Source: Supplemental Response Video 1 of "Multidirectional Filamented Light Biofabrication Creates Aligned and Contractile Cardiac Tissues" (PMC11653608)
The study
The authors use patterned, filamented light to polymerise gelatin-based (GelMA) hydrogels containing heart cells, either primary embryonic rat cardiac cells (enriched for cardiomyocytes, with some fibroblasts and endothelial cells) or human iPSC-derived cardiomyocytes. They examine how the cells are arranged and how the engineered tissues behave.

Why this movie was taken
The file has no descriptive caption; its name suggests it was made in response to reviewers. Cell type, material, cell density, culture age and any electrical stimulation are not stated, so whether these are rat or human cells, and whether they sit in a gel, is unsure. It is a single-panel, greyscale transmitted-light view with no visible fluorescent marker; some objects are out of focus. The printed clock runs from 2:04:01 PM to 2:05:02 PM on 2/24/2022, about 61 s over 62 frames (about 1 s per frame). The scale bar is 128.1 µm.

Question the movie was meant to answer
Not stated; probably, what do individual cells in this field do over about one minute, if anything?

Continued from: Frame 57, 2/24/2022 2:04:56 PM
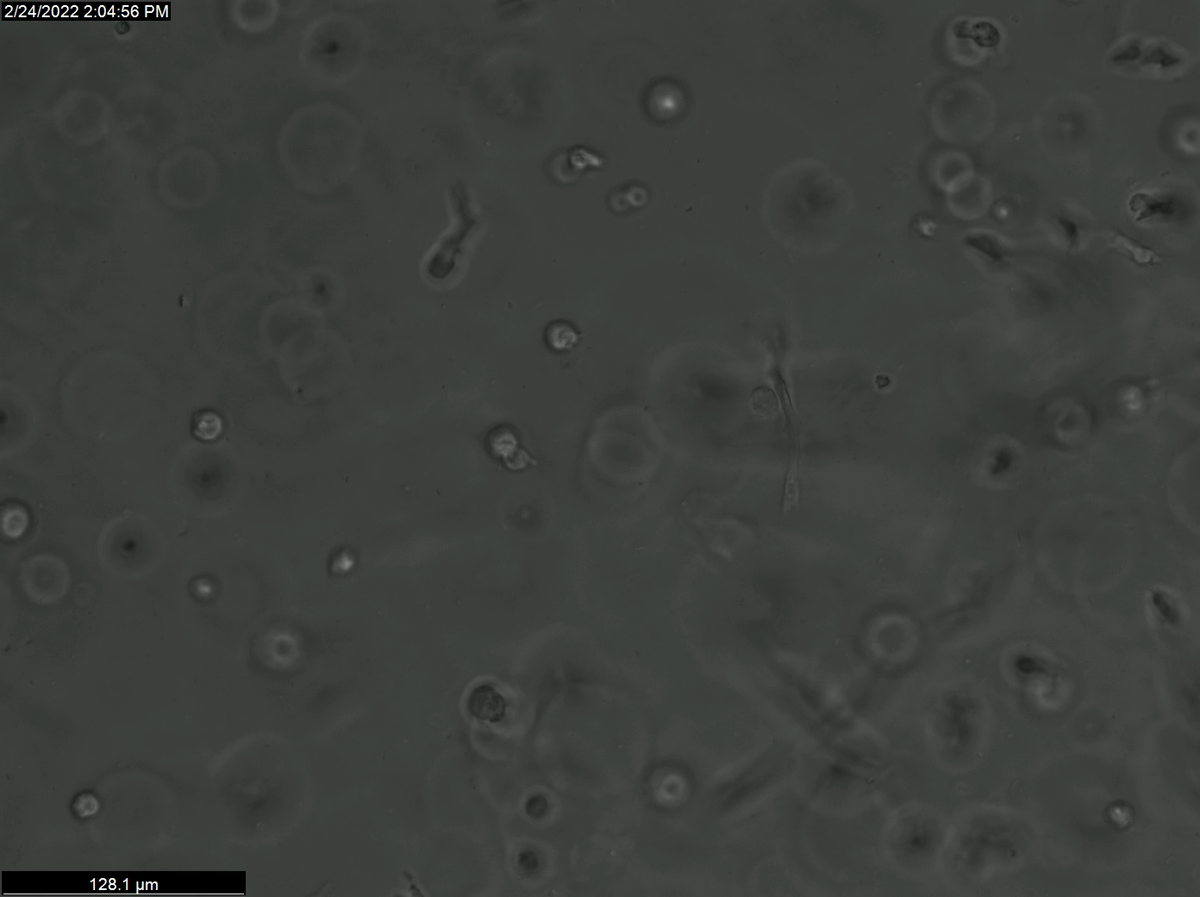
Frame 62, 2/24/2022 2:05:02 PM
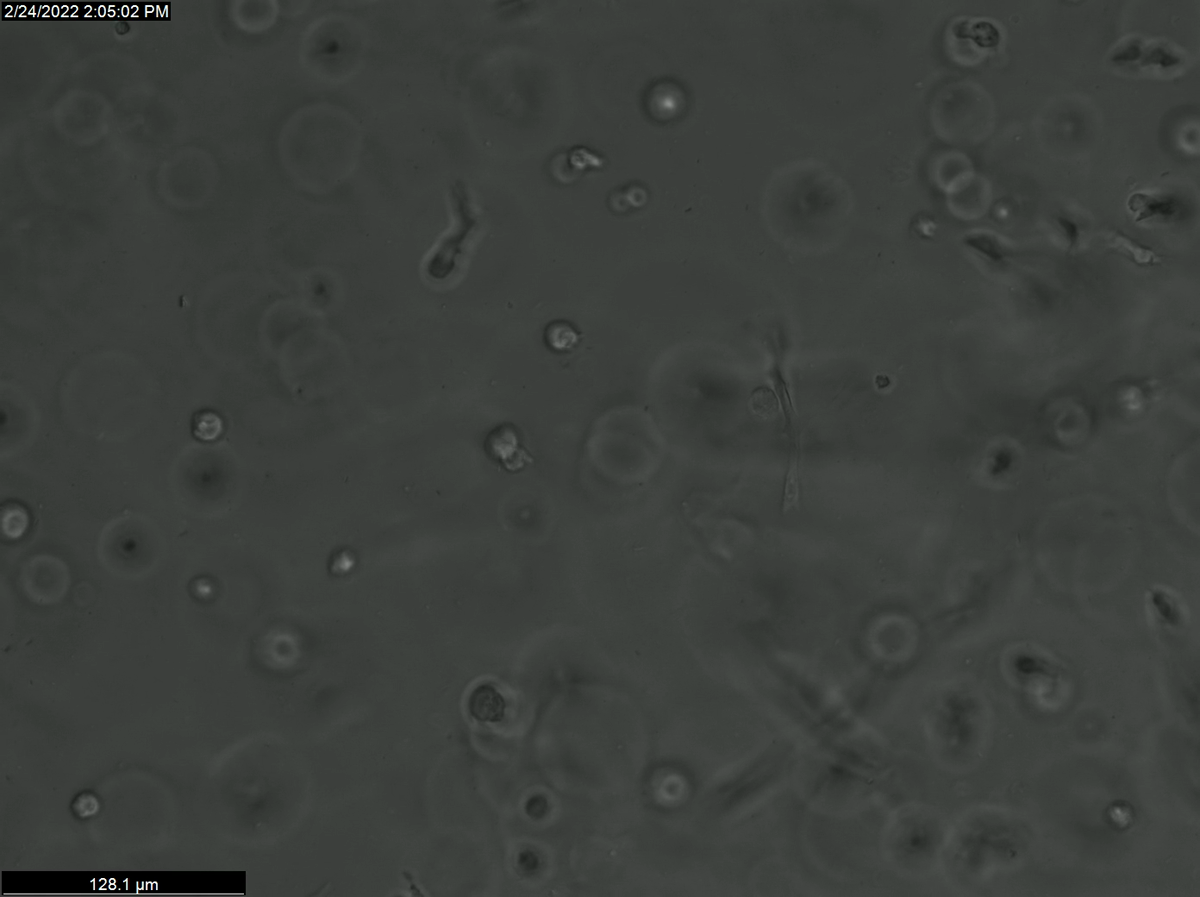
The cells end the minute still beating one by one. The bright round cell contracts at 2:04:58 and 2:05:00, the rounded end of the dark elongated cell at 2:04:58, the bent cell at 2:04:59, and the lobed cell is shortened in the last frame, its knob pulled in. The slender cell keeps its length and the faint cell near its lower tip does not twitch.

Over 61 seconds, at least nine cells deform and recover repeatedly by about 0.5–2 µm, while many others stay still. Their timing shows no common rhythm: the frames in which several contract together are no more frequent than chance would give. The beating cells are therefore probably cardiomyocytes running on their own pacemaker activity, with too few contacts to couple electrically. Cells as round as their quiet neighbours can contract, so roundness does not mark a cell as non-muscle. The quiet cells may be fibroblasts, resting myocytes or dead cells; faster imaging with calcium, viability and cell-type markers would separate them.

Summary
Individual heart cells, held at several depths, beat independently through this minute. In at least nine cells the shape changes abruptly by about 0.5–2 µm, usually for a single frame, and then returns to the same resting outline. The bent elongated cell draws its ends together by up to about 2 µm (around 4%) at 2:04:05, 2:04:46, 2:04:55 and other times. The rounded end of a dark elongated cell is pulled in by about 1.7 µm at 2:04:18, 2:04:22 and 2:04:53. The round half of a necked pair, a bright round cell that retracts its side projection, a lobed cell that pulls in its knob, and several darker or blurred round cells do the same. Speed and recoil fit a cardiomyocyte twitch: depolarisation admits calcium, the sarcoplasmic reticulum releases more, myosin pulls, and elastic restraint restores the shape. The cells contract at different moments, as expected without gap-junction contact. Many others, including the slender cell (about 95 µm), its round neighbour and the faint cell near its lower tip, show no twitch. All keep their place and focus, so a gel or attachments at several heights probably hold them.

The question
The movie answers the assumed question well: over one minute, a subset of single cells beats repeatedly and independently, and none visibly migrates or spreads. Coincident contractions are no more common than chance, so neither field-wide coupling nor effective common pacing is supported. Other work finds that isolated rat myocytes beat independently and synchronise after contact (PMC517946), and that isolated mouse cells have mean beat intervals from 0.12 to 5.3 s (PMC8178324). One frame per second is too slow to read rates here: beats are missed and apparent intervals may be aliases. The movie does not show membrane voltage, calcium or cell type, and cannot say whether quiet cells are fibroblasts, resting myocytes or dead. The authors' purpose is not stated; showing that dispersed cells beat out of step before forming tissue is one guess.

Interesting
1. The lobed cell is shortened in every frame from 2:04:49 to 2:04:55. This could be fast beating caught repeatedly, or sustained contraction from calcium overload. Confidence in the shortening is high, in either cause low. Calcium imaging at 50 frames per second or more would separate them.

2. A large blurred cell is caught contracting about every five seconds (2:04:01, 2:04:06, 2:04:11, 2:04:16, 2:04:21), then at shorter intervals until 2:04:31, and not afterwards. It may be a slow pacemaker that speeds up and pauses, or a faster rhythm aliased by the sampling. Confidence is low. Longer, faster recordings would test it.

3. The most spread, slender cell does not twitch, while many hardly spread, round cells do. Spread cells here may include fibroblasts, and round cells newly embedded myocytes. Confidence is moderate for the pattern, since deeper crossing cells show weak, unproven shifts, and low for the cause. Troponin and vimentin staining of the same, already filmed cells would test it.

